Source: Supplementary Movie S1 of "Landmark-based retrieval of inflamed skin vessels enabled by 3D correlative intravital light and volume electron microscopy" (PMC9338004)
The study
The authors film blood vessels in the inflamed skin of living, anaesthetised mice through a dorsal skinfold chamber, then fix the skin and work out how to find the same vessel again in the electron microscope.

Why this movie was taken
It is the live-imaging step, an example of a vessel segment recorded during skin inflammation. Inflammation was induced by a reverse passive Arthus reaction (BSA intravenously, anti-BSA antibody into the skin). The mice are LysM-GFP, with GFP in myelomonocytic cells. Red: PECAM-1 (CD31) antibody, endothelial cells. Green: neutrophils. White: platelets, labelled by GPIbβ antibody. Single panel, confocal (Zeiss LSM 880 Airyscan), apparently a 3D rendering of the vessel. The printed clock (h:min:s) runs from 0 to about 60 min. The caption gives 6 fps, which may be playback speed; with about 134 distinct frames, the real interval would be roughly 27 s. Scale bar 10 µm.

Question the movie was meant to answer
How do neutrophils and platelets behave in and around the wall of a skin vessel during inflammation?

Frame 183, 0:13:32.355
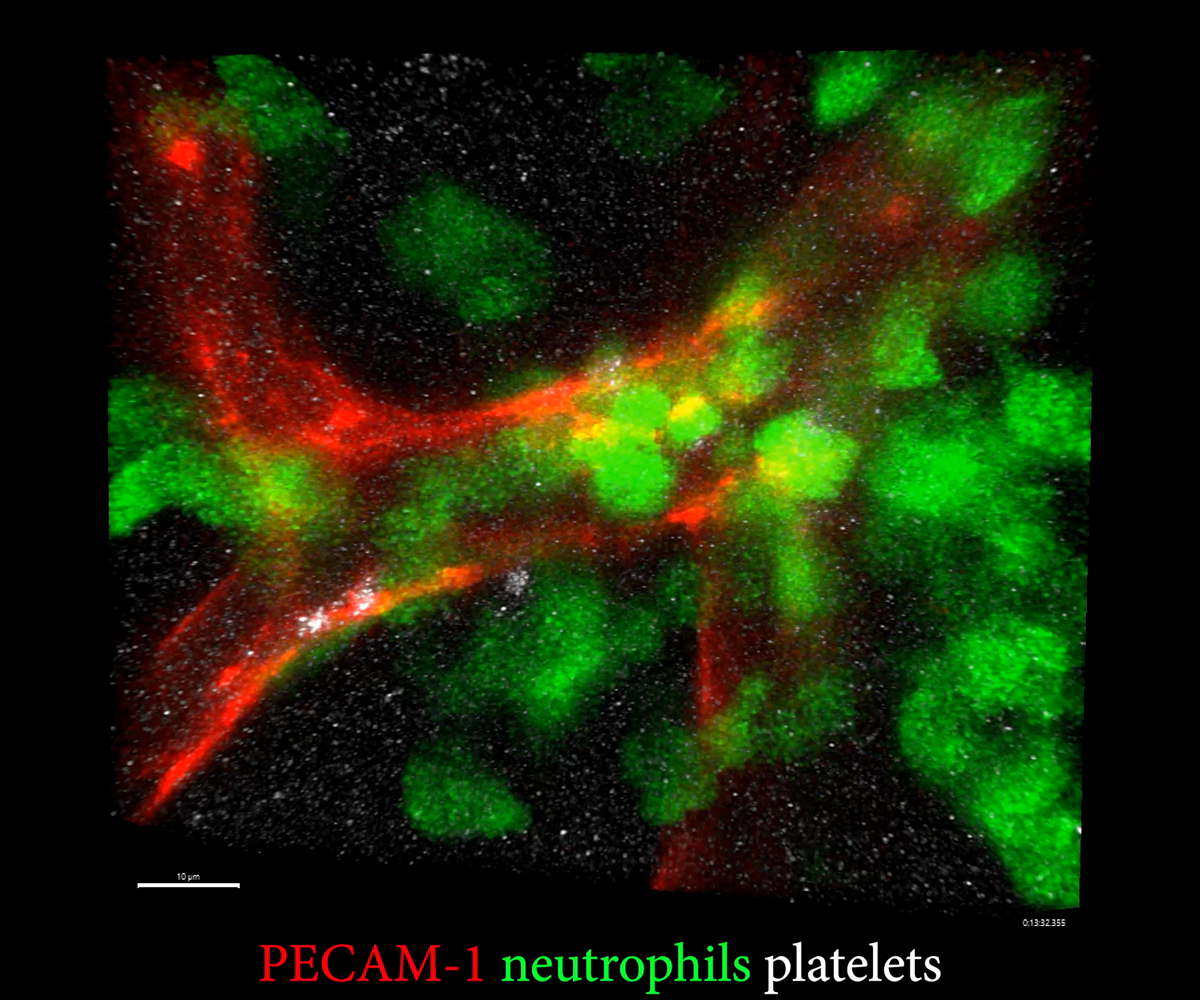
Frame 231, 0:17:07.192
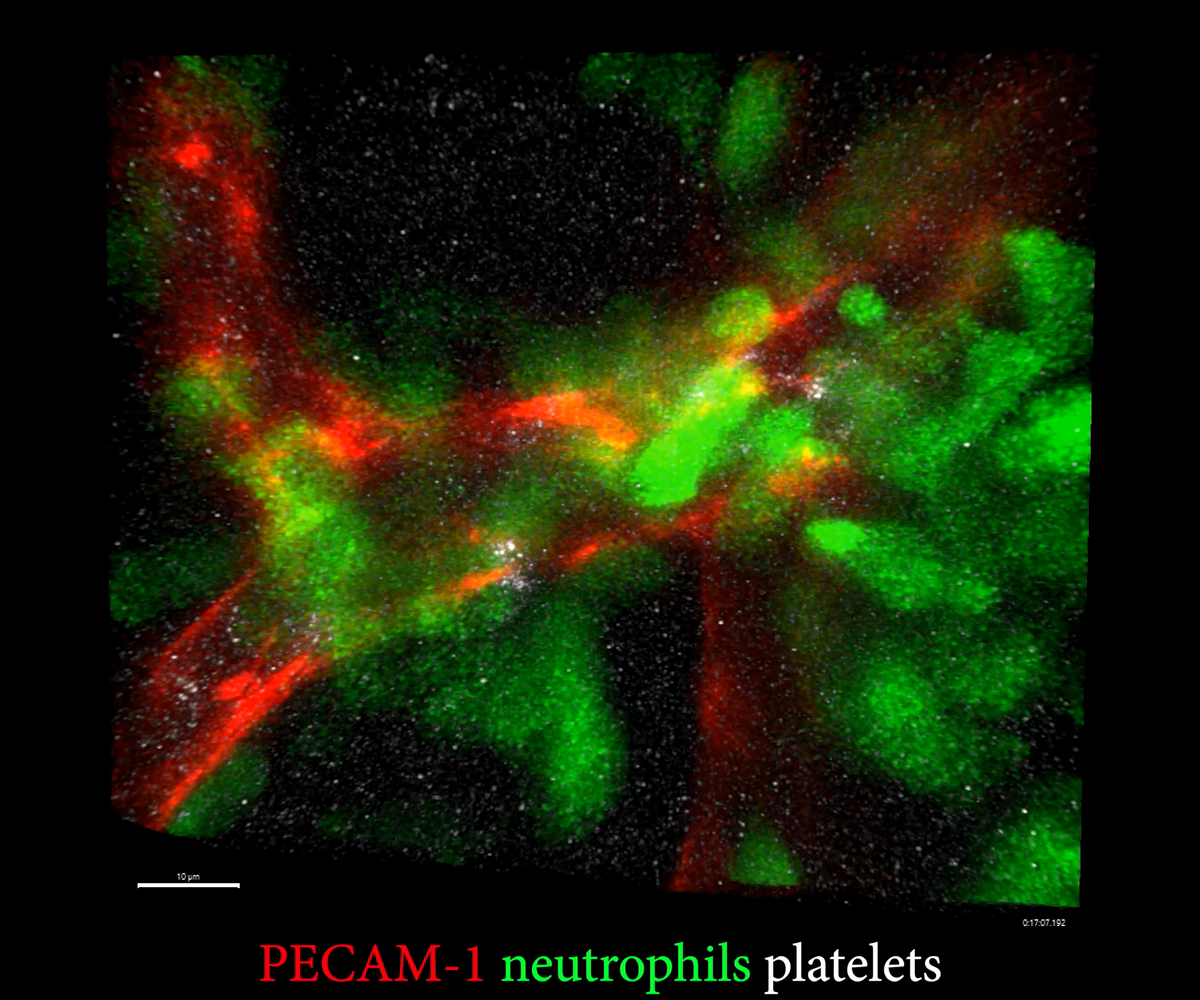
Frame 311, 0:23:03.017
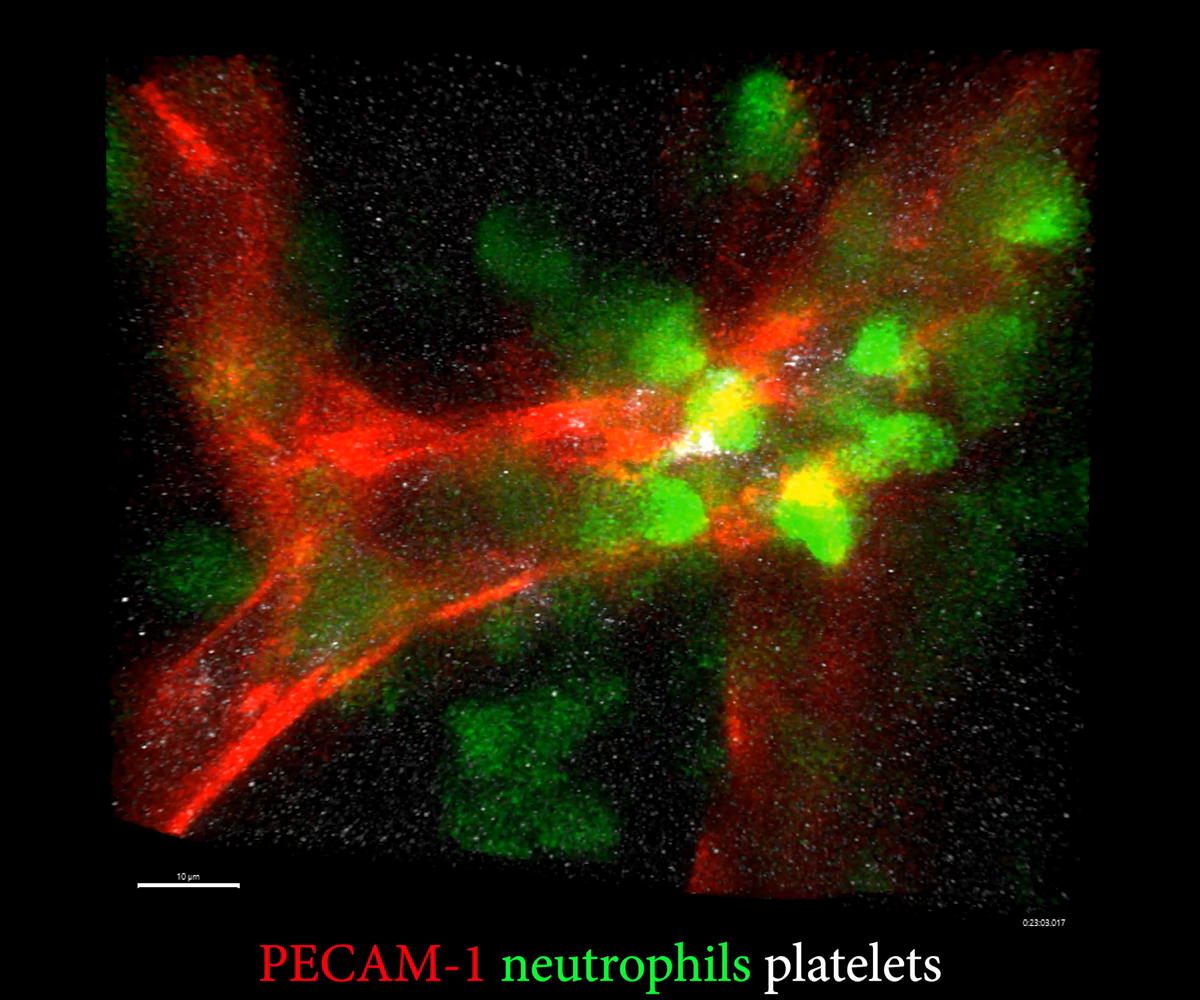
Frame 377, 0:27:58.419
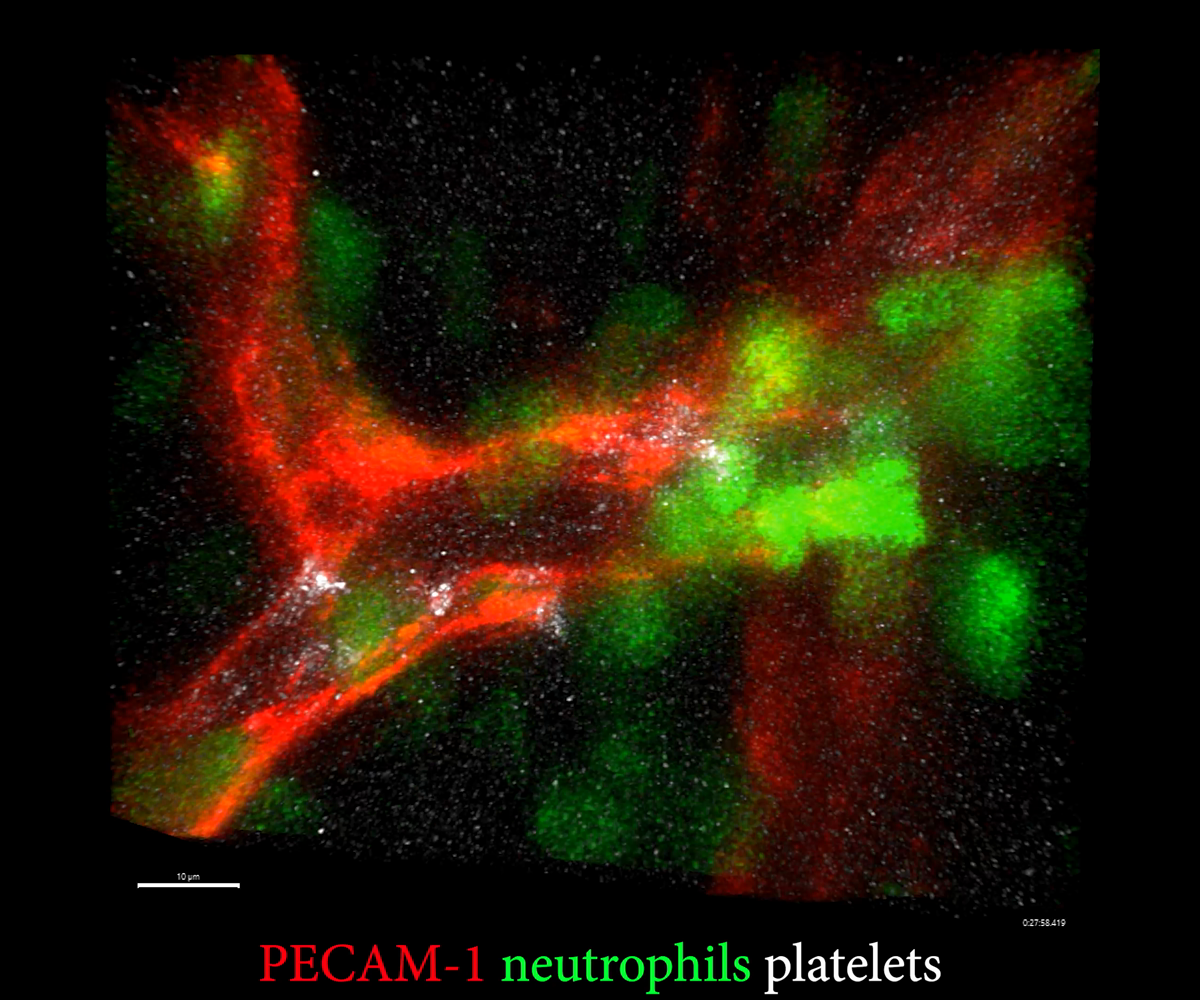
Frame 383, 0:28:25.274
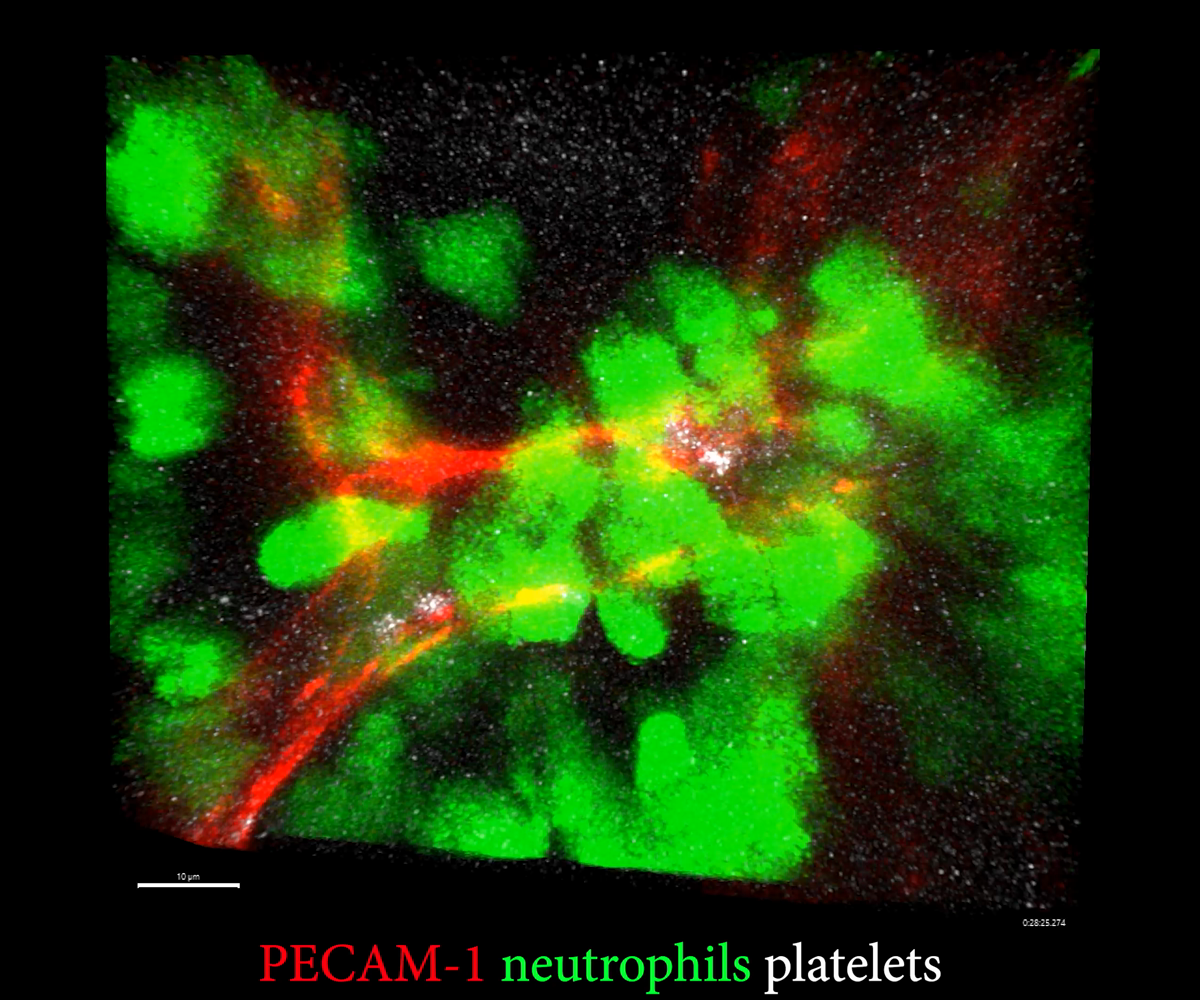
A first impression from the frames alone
A long-lived platelet patch lies at the end of, or just outside, the PECAM-1 wall line. In frames: the GPIbβ patch at 13:32 lies slightly on the tissue side of the PECAM-1 line. At later times (about 15:20, 17:07, 18-21 min, 23-27 min) it stays at the place where a bright PECAM-1 stretch ends, often on its outer edge. My notes called it simply 'on the wall'. Most other patches here lie over the lumen and change within a minute or two. Established: in immune-complex inflammation, single platelets can plug leukocyte-made gaps, where they meet basement membrane through GPVI. Inference: this may be a platelet plug in a junctional gap, or platelets trapped under the endothelium, with circulating platelets joining and leaving it. That would explain why it holds its place while swelling and shrinking. Projection of a curved wall could also put luminal platelets outside the line.

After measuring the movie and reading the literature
Platelets hold one wall spot for 14 minutes
In one inflamed mouse skin vessel, a single small platelet cluster appears within half a minute on the outer edge of the vessel wall and stays there for at least 14 minutes, but the movie cannot show whether it plugs a hole.

The tests that would decide whether this is a plug, namely optical sections, a basement-membrane label, a leak tracer or electron microscopy of this spot, cannot be run on a rendered movie. Two indirect tests came out against a breach. What follows is one patch in one vessel.

Inflamed venules let neutrophils out, and platelets are known to guard those exits. The first reader noticed a platelet patch at, or outside, the endothelial line. The patch is real: absent at frame 177, present at 183, and followed at 33 of 33 time points to frame 377, about 14.4 minutes. After registration to the wall it stays put within about 0.8 µm SD. Elsewhere on the outer side of this wall the longest unbroken platelet run is 9 time points, against 21 here. A second patch near the upper branch also seems long-lived, so persistence alone is not unique.

Its odd position also holds. It is outside the PECAM-1 ridge in 33 of 33 time points, by a median of 1.6 µm. A census done the same way along the wall finds 26 of 43 platelet blobs outside the ridge at this site, but only 1 of 40 elsewhere. That argues against a channel shift, as do the coinciding red and platelet edges later on. One measurement cuts the other way: to the right of the patch the dimmer wall outline is level with it or slightly beyond it, so the wall may simply step outward here.

The mechanism is untested. Neutrophil signal does bridge the wall near the site before onset, but so it does at 79-87% of places and times on this wall. PECAM-1 is dim beside the patch, yet 22-26% of the wall is dimmer. Luminal platelets are often seen opposite, but their signal does not significantly follow that of the patch. The end is hidden when the view brightens and a neutrophil covers the site.

I favour platelets lodged in or under the endothelium at about 0.5, over luminal platelets on a curved or dim wall at 0.35. The preference rests on position, residence and the source's own statement that platelets were seen crossing the basement membrane in the companion study, which I could not open.

The paper prints this patch in Fig. 1a without remark. Of the papers opened, the nearest shows platelets within the venule wall in fixed cornea; another maps long-dwelling platelets at leukocyte exits. What is left is one live residence time and position: a modest case of a known behaviour, worth checking in the original z-stack.

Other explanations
1. Luminal platelets held on a dim or out-of-plane part of a curved wall, about 0.35. For: outline to the right level with or beyond the patch; PECAM there not unusually low, so the wall may be intact; luminal platelet signal raised at the same spot. Against: outside the ridge in 33 of 33; only 1 of 40 blobs elsewhere on the wall projects outside; a projection should not put luminal platelets outside the outline unless endothelium there is poorly stained (inference).
2. Platelets or fragments already outside the wall, free or taken up by a pericyte or macrophage, about 0.12. For: tissue side, stationary, elongated outward at frame 377. Against: nothing tests it.
3. Channel misregistration, about 0.02. Against: red and platelet edges coincide at the lower wall in late frames (both steepest at +1 px); other blobs on the same wall are not shifted (1 of 40 outside).
4. Noise, hot pixel or green bleed-through, about 0.01. Against: moves with tissue, z mostly above 10, low green at the core.

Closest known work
Nearest opened: PMC8329926 (passages). Same: platelets beneath the endothelium within the inflamed venule wall, and outside it, alongside neutrophil emigration. Differs: cornea, fixed tissue, no timing.
PMC7666582 (passages). Same: single platelets at junctions, low-pericyte spots and leukocyte exit sites, with prolonged contact mapped over time. Differs: cremaster; the passages read do not describe a patch on the tissue side of the wall line.
PMC4859536 (passages): platelets adhere at venular junctions that become exit sites. Differs: luminal, before leukocytes.
PMC4285099 and PMC13100282, reviews, passages: single platelets plug small breaches over exposed matrix.
Not opened: Gros et al. 2015, 'Single platelets seal neutrophil-induced vascular breaches via GPVI during immune complex-mediated inflammation in mice' (title seen in PMC7666582); Currie et al. 2022, the companion (no open copy found), which by the source's account shows platelets crossing the basement membrane and may already report this.
Left as new: one measured live residence time (at least 14.4 min) and position for a single patch.

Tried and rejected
A neutrophil crossing nearby just before onset: true by eye but matched at 79-87% of all places and times on this wall, so dropped as evidence. PECAM-dim stretch as a gap: 22-26% of the wall is dimmer, dropped. Red notch at the core: green dips too, possible blending, dropped. Coupled swelling with luminal platelets: rho 0.28, p 0.12, not supported. Seeding by the luminal patch that slides along the wall: it arrives around frames 195-201, after onset. Straight-line fit to the ridge was unstable where a second red line or neutrophil dominated; replaced by flank-based and per-column ridges. Disappearance at frame 383: view or focus changes, not used.

